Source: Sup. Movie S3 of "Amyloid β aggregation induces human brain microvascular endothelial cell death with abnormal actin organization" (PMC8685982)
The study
The authors culture human primary brain microvascular endothelial cells (hBMECs) with amyloid β (Aβ), a peptide deposited on brain vessel walls in cerebral amyloid angiopathy. They image Aβ and cells together over many hours, using Aβ tagged with fluorescent quantum dots (QDAβ).

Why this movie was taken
It is the 10 µM Aβ42 condition; other movies use other doses or a control without Aβ42. hBMECs on gelatin-coated glass-bottomed wells received medium with 10 µM Aβ42 and 30 nM QDAβ. Left: greyscale view of the cells (probably transmitted light; mode not stated). Right: red QDAβ fluorescence, reporting where Aβ is; the cells carry no fluorescent marker. The panels appear to show the same field. Widefield inverted microscope, 20× objective, 37 °C, one image every 10 min; printed clock 00:00 to 24:00, read as h:min. Scale bar 50 µm. White arrowheads are added by the authors to mark points of interest. File frames include repeats.

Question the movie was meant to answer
How do the distribution of Aβ and the shape and movement of the cells change over time, and is there any relation between them?

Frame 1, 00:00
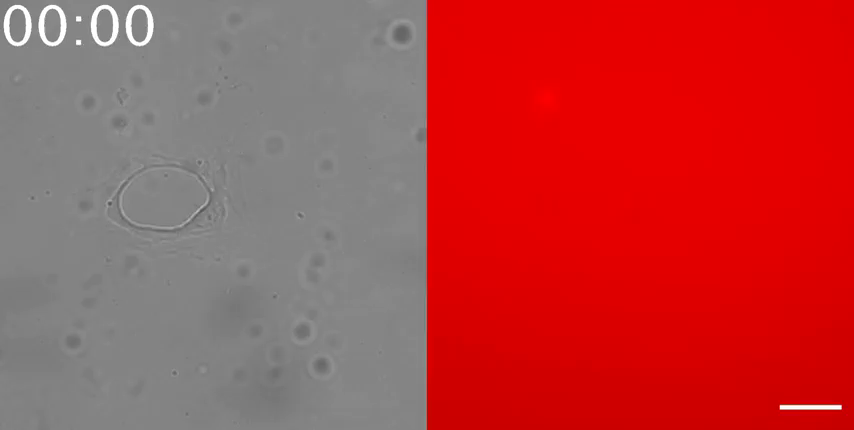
Human brain microvascular endothelial cells normally line capillaries as a thin, junction-sealed sheet that forms the blood-brain barrier. They attach to matrix through integrins and change shape or crawl by remodelling actin. Aβ42 is an aggregation-prone peptide: monomers and small oligomers nucleate, then grow into β-sheet fibrils that can deposit on matrix and cell surfaces. In cell-free tests, trace QDAβ co-aggregates with unlabelled Aβ42 (PMC2794548), so fluorescence should pass from diffuse to locally concentrated as aggregates form. The experiment asks where that happens and whether cell shape and movement change with it.

At the start, Aβ is still mostly dispersed in the medium, because QDAβ gives a nearly even glow with no network or cell-shaped pattern; the shallow gradient is probably uneven illumination. One faint, blurred spot lies over a small clump in the transmitted view, perhaps an early aggregate or label stuck to debris.

The cell material is thin and hard to outline. The clearest structure is a smooth oval, roughly 75 by 50 µm, with a sharp refractile rim. Its interior looks as empty as the bare substrate, while a small granular area with a dark, nucleolus-like dot lies just outside the rim, and on the opposite side a second, fainter edge runs only about 10 µm beyond it. This suggests a gap surrounded by a narrow band of flat cytoplasm, which could belong to one ring-shaped cell or to several neighbours. Later movement of the rim should help decide. No response to Aβ can be judged yet.

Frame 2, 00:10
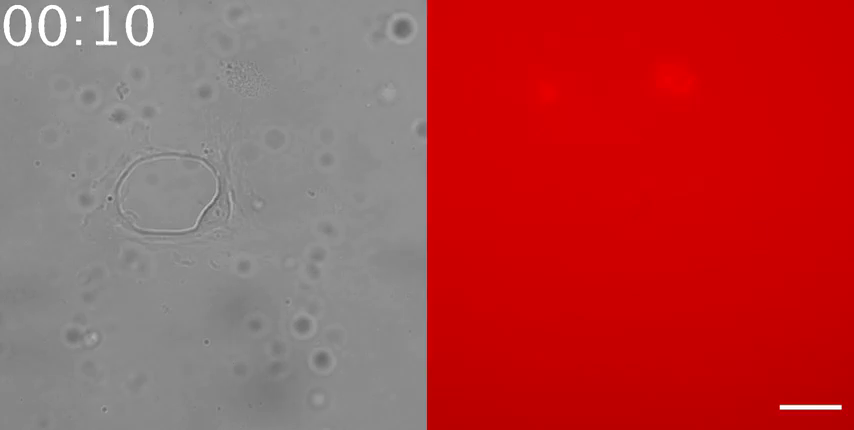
The refractile rim is actively moving. After allowing for a small shift of the whole field, it has expanded outward on most sides, roughly 10% wider and 20% taller, while its lower right side now bends inward. If this is a gap, the bordering endothelial cells are retracting, probably through actomyosin tension, while one stretch stays anchored or protrudes. A single cell spreading would also enlarge the outline, so its identity remains open.

Aβ has gained a second local concentration: QDAβ now marks a patch about 40 µm across, matching a granular cluster newly visible in the transmitted view. Its sudden arrival at that size suggests preformed aggregates settling from the medium, perhaps with cell debris, rather than fibrils growing in place. The diffuse glow is dimmer, but so small a patch is unlikely to account for that; bleaching or lamp drift could.

QDAβ does not outline the rim, and the patch lies well away from it, so this movement cannot yet be tied to local Aβ deposition.

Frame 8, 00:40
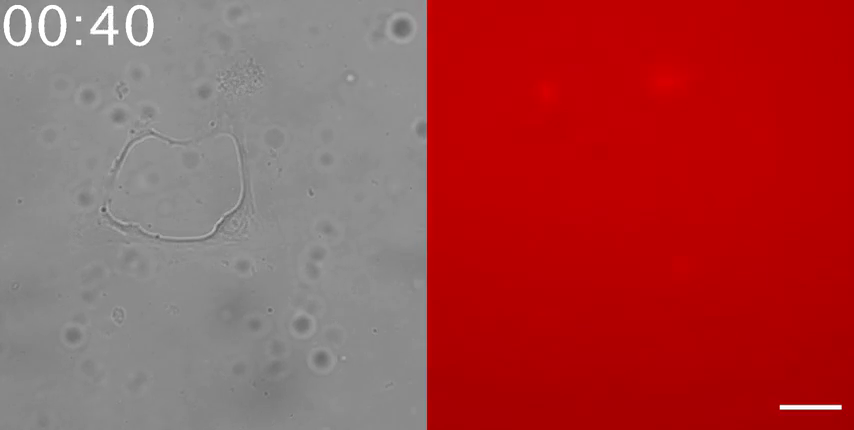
The gap reading gains support: the border keeps retreating, and the enclosed area, about 83 by 63 µm at 00:10, now spans roughly 113 by 88 µm. Its interior still shows no nucleus, while a granular, possibly nuclear region lies just outside the lower right border, where a cell should be if it rims a hole. Single-cell spreading is not excluded.

Most of the widening was done by 00:30, with edges moving about 0.5 µm/min, plausible for active retraction. It is uneven: the right edge swept through the fine strands beside it, the lower left drew out to a point, and the upper edge came to dip inward between two advancing lobes. Probably actomyosin tension pulls the border back where adhesions release, while held or protruding stretches lag.

Aβ stays in the two earlier deposits, plus a faint third QDAβ focus from 00:30, beyond the lower right border. The diffuse glow keeps dimming. No QDAβ lines the moving edge, so the retraction needs no local visible deposit, though dissolved Aβ could still act.

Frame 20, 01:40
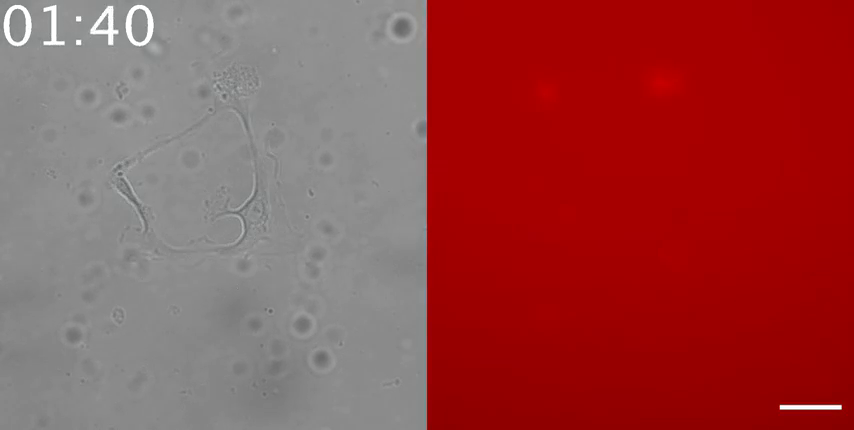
The endothelial border has switched from retreat all round to local pulling and protrusion. Its upper dip straightened by 01:00 and the top corner drew up toward the large deposit. On the left, an outer tail stretched, then let go around 01:20-01:30, and that side moved inward roughly 20 µm and thickened into a spindle. This looks like a rear adhesion failing under actomyosin tension.

At lower right, the cell with the probable nucleus sends a ruffled protrusion inward, beside an arc curved back toward the nucleus. That strengthens the gap reading, but the freed left side suggests narrow cell strands rather than a continuous sheet; one ring-shaped cell remains possible.

The earlier view that the deposit lies well away no longer holds: a cell strand now reaches it. The cluster and its QDAβ signal have become more compact and shifted a few micrometres toward the cell, suggesting attachment and pulling, though contact is not proof. QDAβ still does not mark the other borders.

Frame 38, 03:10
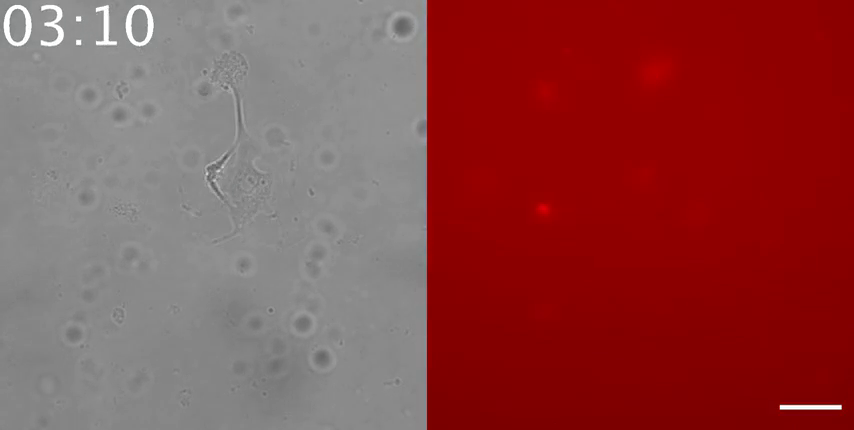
The looped arm has contracted and folded back onto its cell, closing the bare space it enclosed. The left side advanced inward in steps until 02:40, then faster, covering roughly 25-30 µm in the last 10 minutes. This pattern fits tension building in an actomyosin-rich strand and releasing as adhesions fail. What remains is a compact body with one clear nucleus and a long process to the large Aβ deposit. My earlier gap reading needs correcting: this was most likely one cell (a second, merged one is not excluded) stretched around empty substrate.

The large deposit moved about 10 µm away from the cell body while still joined to it, so simple pulling toward the cell no longer fits; a motile tip may be carrying it.

By 02:30, a compact QDAβ focus appeared with a granular cluster outside the left arm, probably a settled aggregate. It stayed put as the cell withdrew. A fainter QDAβ spot now overlaps the folded arm, perhaps cell-bound Aβ, though it is barely above background.

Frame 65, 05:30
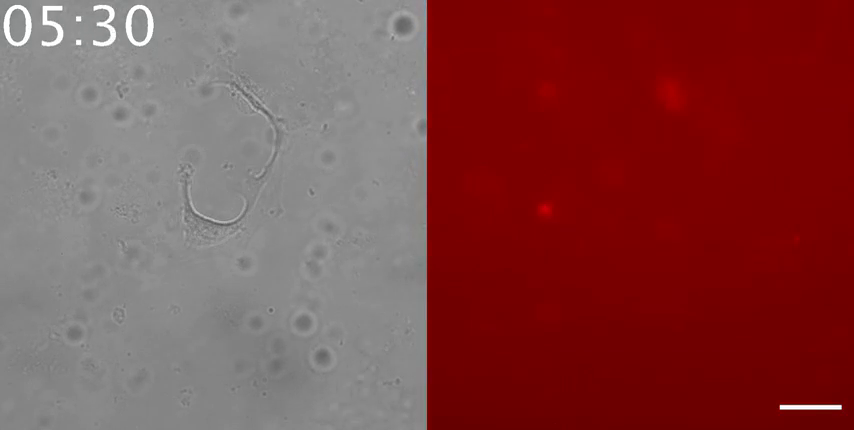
The endothelial cell re-spreads, then bends again. By 03:30 the folded arm had opened into broad, thin lamellae, suggesting rapid actin-driven protrusion. By 04:00 the left lamella had withdrawn, leaving a smooth concave edge that widened into an open C as the two ends separated, mostly after 05:00. In other cells, contractile actin forms such arcs between anchored ends. This repeated looping supports one cell stretched over bare substrate.

Aβ moves with the cell. The large QDAβ deposit edged farther out by 03:30, then shifted about 25-30 µm, mainly after 04:10, as the upper arm swung the same way. It now lies elongated along that arm, so it is probably bound and dragged. The faint spot I doubted at 03:10 follows the granular tip of the other arm, making cell-bound Aβ more likely, and the weak lower-right focus roughly follows the body's edge. The brightest focus, untouched by the cell, stays put, which argues against drift. Whether Aβ drives the shape changes remains unknown.

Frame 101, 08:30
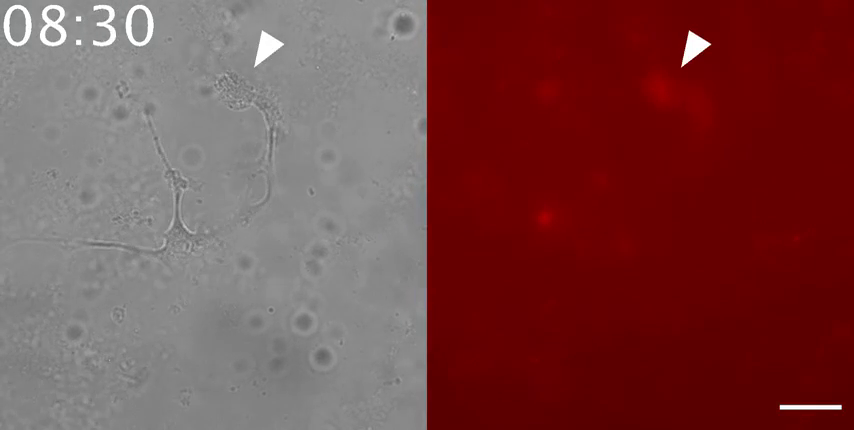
The cell is pulling itself into a branched form with long processes, while Aβ builds up along the arm that holds the large deposit and material begins to carpet the substrate. A second QDAβ patch strengthens over that arm's bend from 06:00, holds roughly in place until 07:50, then shifts about 25 µm toward the large deposit by 08:30. The fine strands anchoring the bend's outer side are gone by 08:00, so released tension probably dragged bound Aβ along. The deposit itself, now a rounded granular cluster at the arm's end, moves less than 10 µm.

The body slides sideways until about 07:00, then sends out a process reaching over 130 µm by 08:30, as the sheet between body and arm thins to a faint strand. That weak link reopens the possibility of two cells. After 08:00 the granular side tip also throws out a thread, about 60 µm long, to the small clump that has carried a faint QDAβ spot since 00:00.

QDAβ foci follow the granular side tip and the body, strengthening cell association; surface binding and uptake cannot be separated. The brightest focus, previously fixed, shifts about 9 µm toward the new process between 07:00 and 08:00, perhaps caught by unseen cell extensions. Away from the cell, fine granules now spread over much of the formerly clear glass. They probably include settling Aβ aggregates: without cells, QDAβ and Aβ42 at a higher dose built up on glass from about 1.5 h to 12 h (PMC2794548). Their QDAβ signal is still too faint to prove it.

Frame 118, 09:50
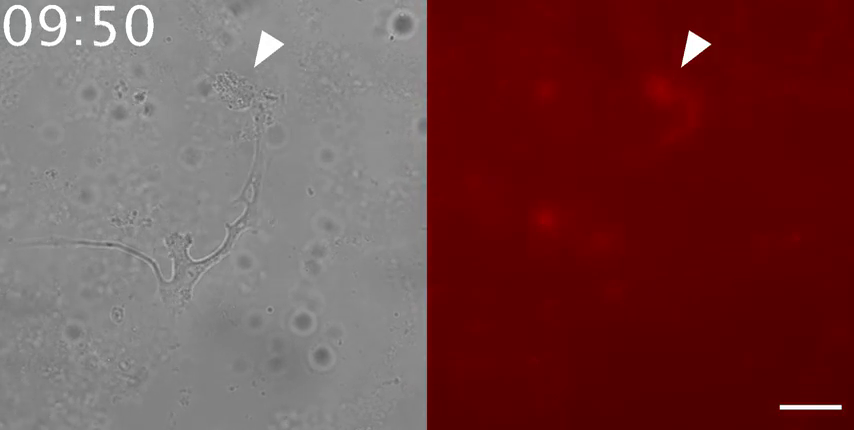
The cell pulls its branches in and shifts its body, and Aβ travels with it. Between 08:30 and 08:40 the thread beyond the granular side tip breaks. Its near part snaps back into the tip, while a beaded remnant roughly 30 µm long stays on the small clump it had reached and curls up there by 09:00. The far attachment thus held longer than the thread itself, and the cell probably shed a piece of process. A thin extension regrows from the tip by 09:00-09:20, and by 09:50 only a stub remains: brief protrusion followed by renewed actomyosin contraction. One QDAβ focus follows this tip over roughly 50 µm and another follows the body over about 35 µm, while foci away from the cell barely move. This is the strongest evidence yet for cell-bound or internalised Aβ.

The faint bridge to the arm thickens after 09:00 into a continuous, perforated process as the arm's far end thins, probably because cytoplasm moves inward. This favours one cell over the two I reopened at 08:30.

The large deposit stays put, but QDAβ on the neighbouring bend stretches into a hook along granular material beside the thinning arm. The cell may be dragging Aβ along or leaving it behind. The clump with the shed remnant shows no clear gain in QDAβ, so the causal role of Aβ remains open.

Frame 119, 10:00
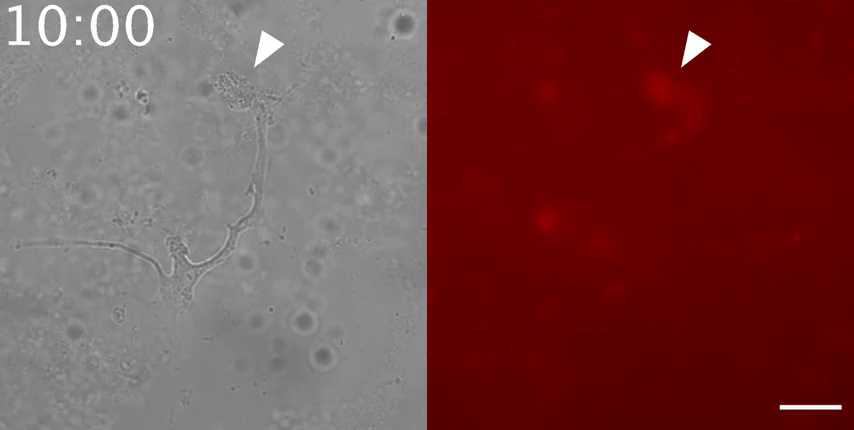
The endothelial cell makes only small, local contractions over these 10 minutes, while its body and the arm to the large Aβ deposit hold their positions. The granular side stub rounds up into a tighter knob, continuing the withdrawal seen by 09:50. The long process opposite the arm now ends in a small, distinct bulb, set back by perhaps 5 µm. This could be early retraction, although its earlier tip was too faint to place well. Along the arm, the small perforation appears to have opened to the side, leaving a short spur beside a smooth concave edge. Probably its thin outer strand failed under actomyosin tension.

Aβ is not visibly redistributed: QDAβ still marks the large deposit, the hook beside the arm, the side stub and the body in nearly the same places. The slightly brighter overall glow is field-wide, so it does not indicate new deposition. Such small cell movements neither strengthen nor weaken the link to Aβ.

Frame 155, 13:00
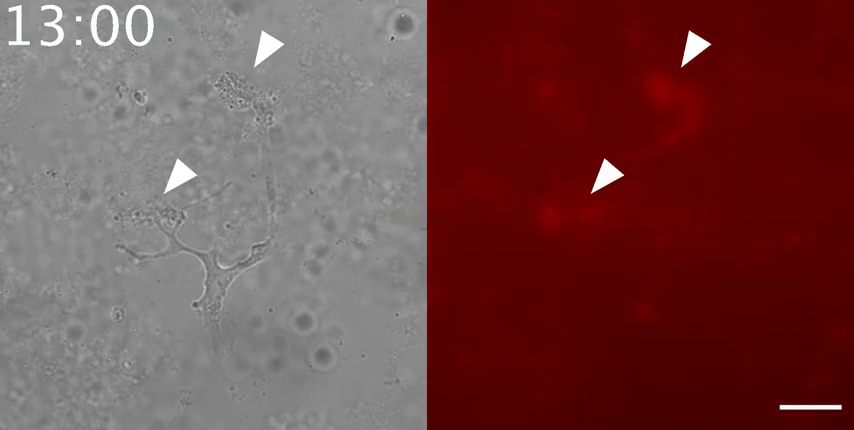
The endothelial cell pulls back its two long arms, which shows what travels with it and what stays. The opposite process loses about 50 µm by 10:30, so the bulb at 10:00 was indeed early retraction; the shortened rest becomes a side branch. The arm to the large Aβ deposit briefly branches outward around 11:00, then thins and is nearly gone by 12:00, probably as adhesions failed under actomyosin tension. By 13:00 a faint process again spans most of that path, perhaps regrowing along remaining retraction fibres, and a new slender tail leaves the body on the side away from the deposit.

The large deposit and its QDAβ hook barely move as the arm withdraws. The hook is therefore mostly left behind, held by substrate or cell remnants rather than carried, which answers the question from 09:50. It even brightens by about a quarter while the isolated clump hardly changes, so Aβ may keep collecting on it from the medium without a substantial arm. By contrast, one QDAβ focus shifts about 25 µm with the body and becomes brighter and more compact, and another follows the granular side tip a similar distance and also brightens. That tip now meets the granular cluster holding the previously brightest focus, so the cell may be gathering aggregates. Whether Aβ causes these shape changes remains unresolved.

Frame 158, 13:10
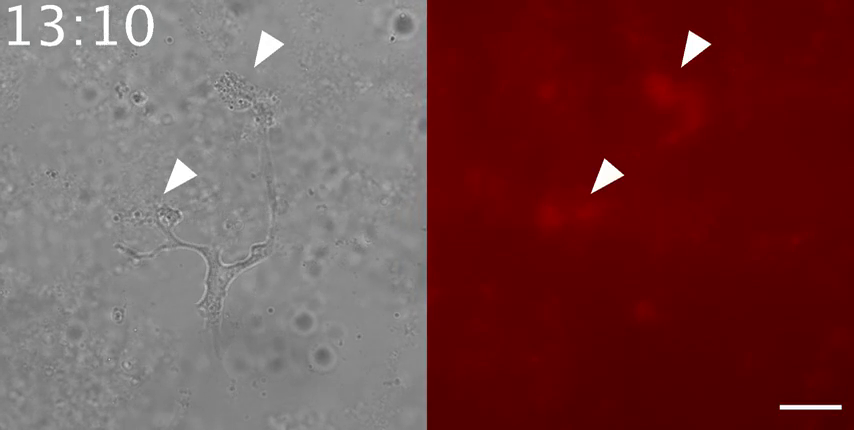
The endothelial cell tightens its side tip while it keeps a slender link to the large Aβ deposit. The granular tip, spread out at 13:00 with a fine strand trailing away from it, has rounded into a compact knob and the strand is no longer visible. Probably a weak attachment let go and actomyosin contraction gathered the tip. The small bulb on the side of the body is also drawn in. The process regrowing toward the deposit now looks narrower and more continuous, perhaps because tension has straightened it, while the opposite tail persists.

The QDAβ focus at the side tip edges a few micrometres the same way as the knob, toward the neighbouring aggregate, which stays put. The shift is near the limit of this blurred signal, but it fits Aβ carried by the tip. The two foci remain separate, so gathering of aggregates is not yet shown. The body focus, large deposit and hook hold their places.

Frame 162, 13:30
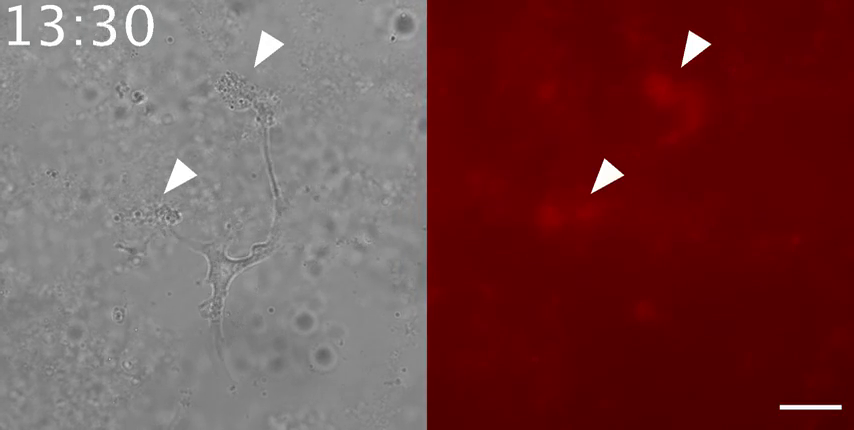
The endothelial cell is withdrawing its two side branches and strengthening the arm to the large Aβ deposit, shifting its hold from one side to the other. The lower branch goes first: by 13:20 about 40 µm of it is gone, leaving granular remnants at its former end. By 13:30 the upper branch has thinned to a faint strand, probably as adhesions failed and actomyosin tension drew cytoplasm inward. Meanwhile the arm to the large deposit becomes thicker and sharper, perhaps filled by that cytoplasm, and the opposite tail also looks longer.

Aβ does not follow the withdrawing branches. The compact granular knob has loosened into a granular streak alongside the neighbouring aggregate, and its QDAβ focus stays there, still separate from its neighbour. The focus that had travelled with this tip is therefore being left behind, perhaps on shed cell remnants or stuck to the other aggregate. The cell may thus carry Aβ and then deposit it where a process ends, though whether Aβ prompts the retraction remains unknown.

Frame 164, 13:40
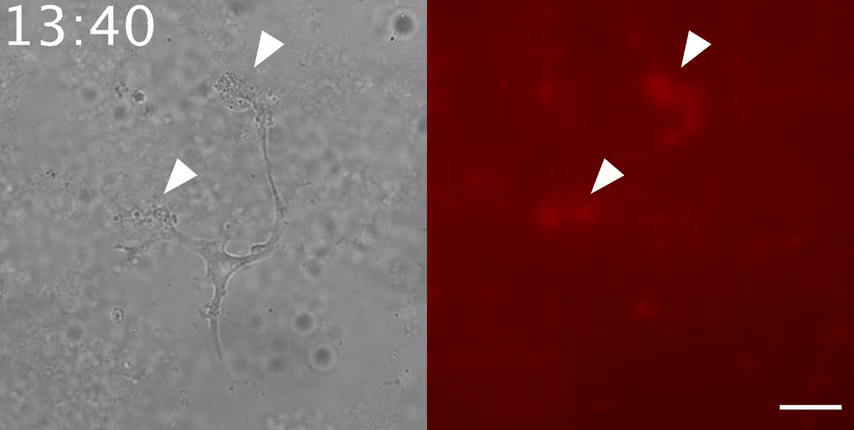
The endothelial cell appears to be reinvesting in the upper side branch that it seemed to be abandoning. The faint strand of 13:30 is now a broader, double-edged process running from the body toward the granular streak, so my reading of steady withdrawal was premature. Probably the strand kept its far attachment, and actin-driven protrusion or returning cytoplasm refilled it. The body widens at that branch's base, while the bay between body and long arm flattens. The arm to the large Aβ deposit persists but bends outward slightly, with a small swelling at its elbow. The opposite tail looks straighter and its visible end is nearer the body, although the tip is too faint to measure retraction.

Aβ does not redistribute with this: QDAβ keeps two separate foci along the streak, and the body focus, large deposit and hook hold their places. The left-behind focus may therefore still be within the cell's reach, so its release is not yet settled.

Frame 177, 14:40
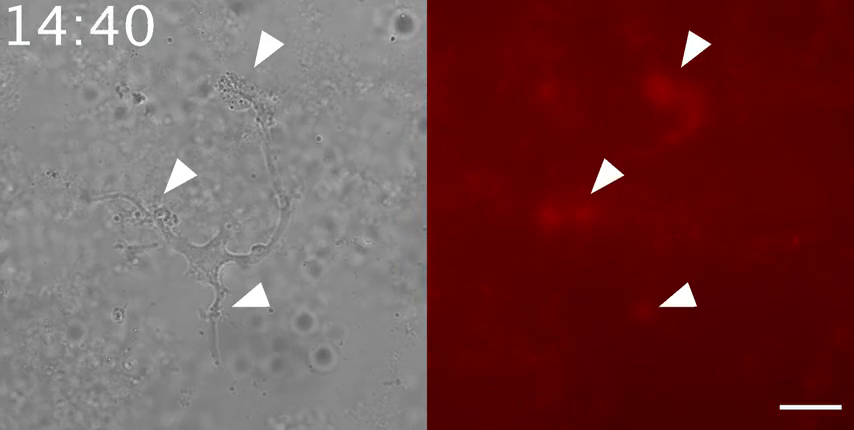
The endothelial cell has committed to the upper side branch, spreading toward it and growing past the Aβ-bearing streak. By 14:00 the branch thickens and meets the streak. Between 14:10 and 14:30 a slender process appears beyond it, about 60 µm long, fast enough to suggest actin-driven extension along an existing fibre. The body broadens into a pointed, flatter sheet and shifts roughly 10-15 µm that way. The upper part of the arm to the large deposit fades from 14:00, probably thinning or flattening as cytoplasm is redistributed, while the elbow swelling persists. The tail shortens slightly.

Aβ does not follow. Both QDAβ foci hold along the streak as the process crosses it, so they are back within the cell's reach but not visibly carried. What I called the body focus sits at the granular knot on the tail's neck and stays there as the body moves away, so it now marks that site rather than the body. The large deposit and hook are unchanged. Contact with Aβ evidently does not stop protrusion, but whether it guides it is unknown.

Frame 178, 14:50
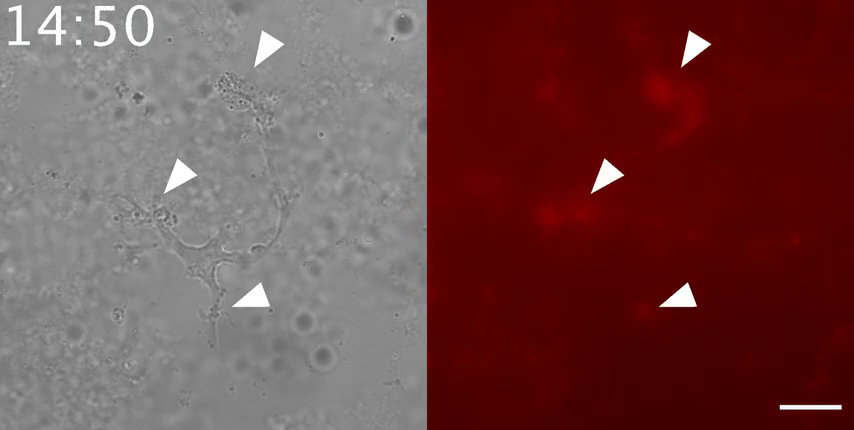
The endothelial cell draws in several extensions at once, so calling it committed to the upper side branch at 14:40 was too strong. The slender process beyond the Aβ-bearing streak loses roughly 20 µm of visible length in 10 minutes. The opposite tail thins and shortens by about 10-15 µm, and the upper arm to the large deposit narrows to a faint thread. The body stays in place, with smooth concave edges between its branches, suggesting a cell under tension: actomyosin probably pulls back weakly attached tips while firmer anchors hold. The arm's elbow splays slightly, perhaps a local attachment or small protrusion. Some of the faded lengths may have flattened rather than retracted.

QDAβ does not follow these movements. Both streak foci stay as the process withdraws past them, and the tail-neck focus, large deposit and hook keep their places. Reaching past Aβ therefore neither stabilised this process nor visibly moved the aggregates.

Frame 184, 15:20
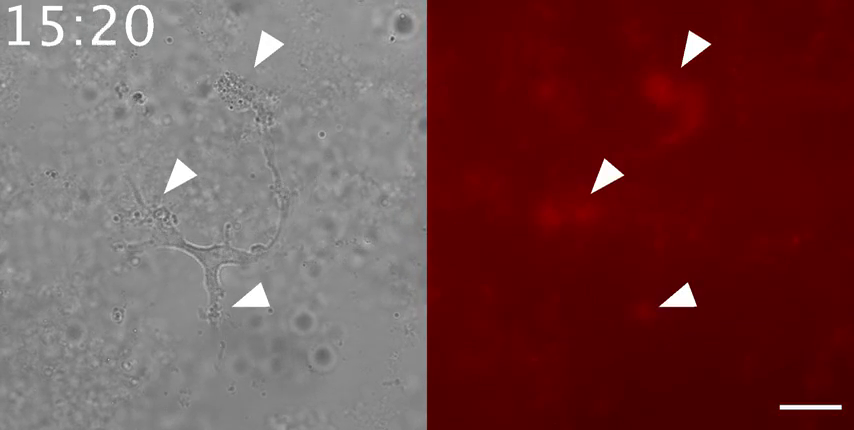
The endothelial cell re-anchors on several sides and pulls itself taut between those anchors. By 15:00 a smooth concave edge runs from the tail neck to the lower side branch, and by 15:20 that branch again reaches about 40 µm from the body, near the granular remnants it left at 13:20. The earlier loss there was thus not final; actin-driven spreading probably reused old attachments. The body slims from a triangular sheet into a T, with a thicker stem to the tail neck, consistent with tension between firm adhesions. A short spur grows from its upper edge, and the upper arm to the large Aβ deposit thickens again by 15:10, probably refilled with cytoplasm. The outer tail is reduced to a faint, detached-looking strand.

Aβ does not redistribute: QDAβ still marks the streak foci, tail-neck knot, large deposit and hook. Three of the cell's extensions lead to Aβ-bearing sites, but the lower branch does not end on clear QDAβ, so whether Aβ helps anchor the cell remains unresolved.

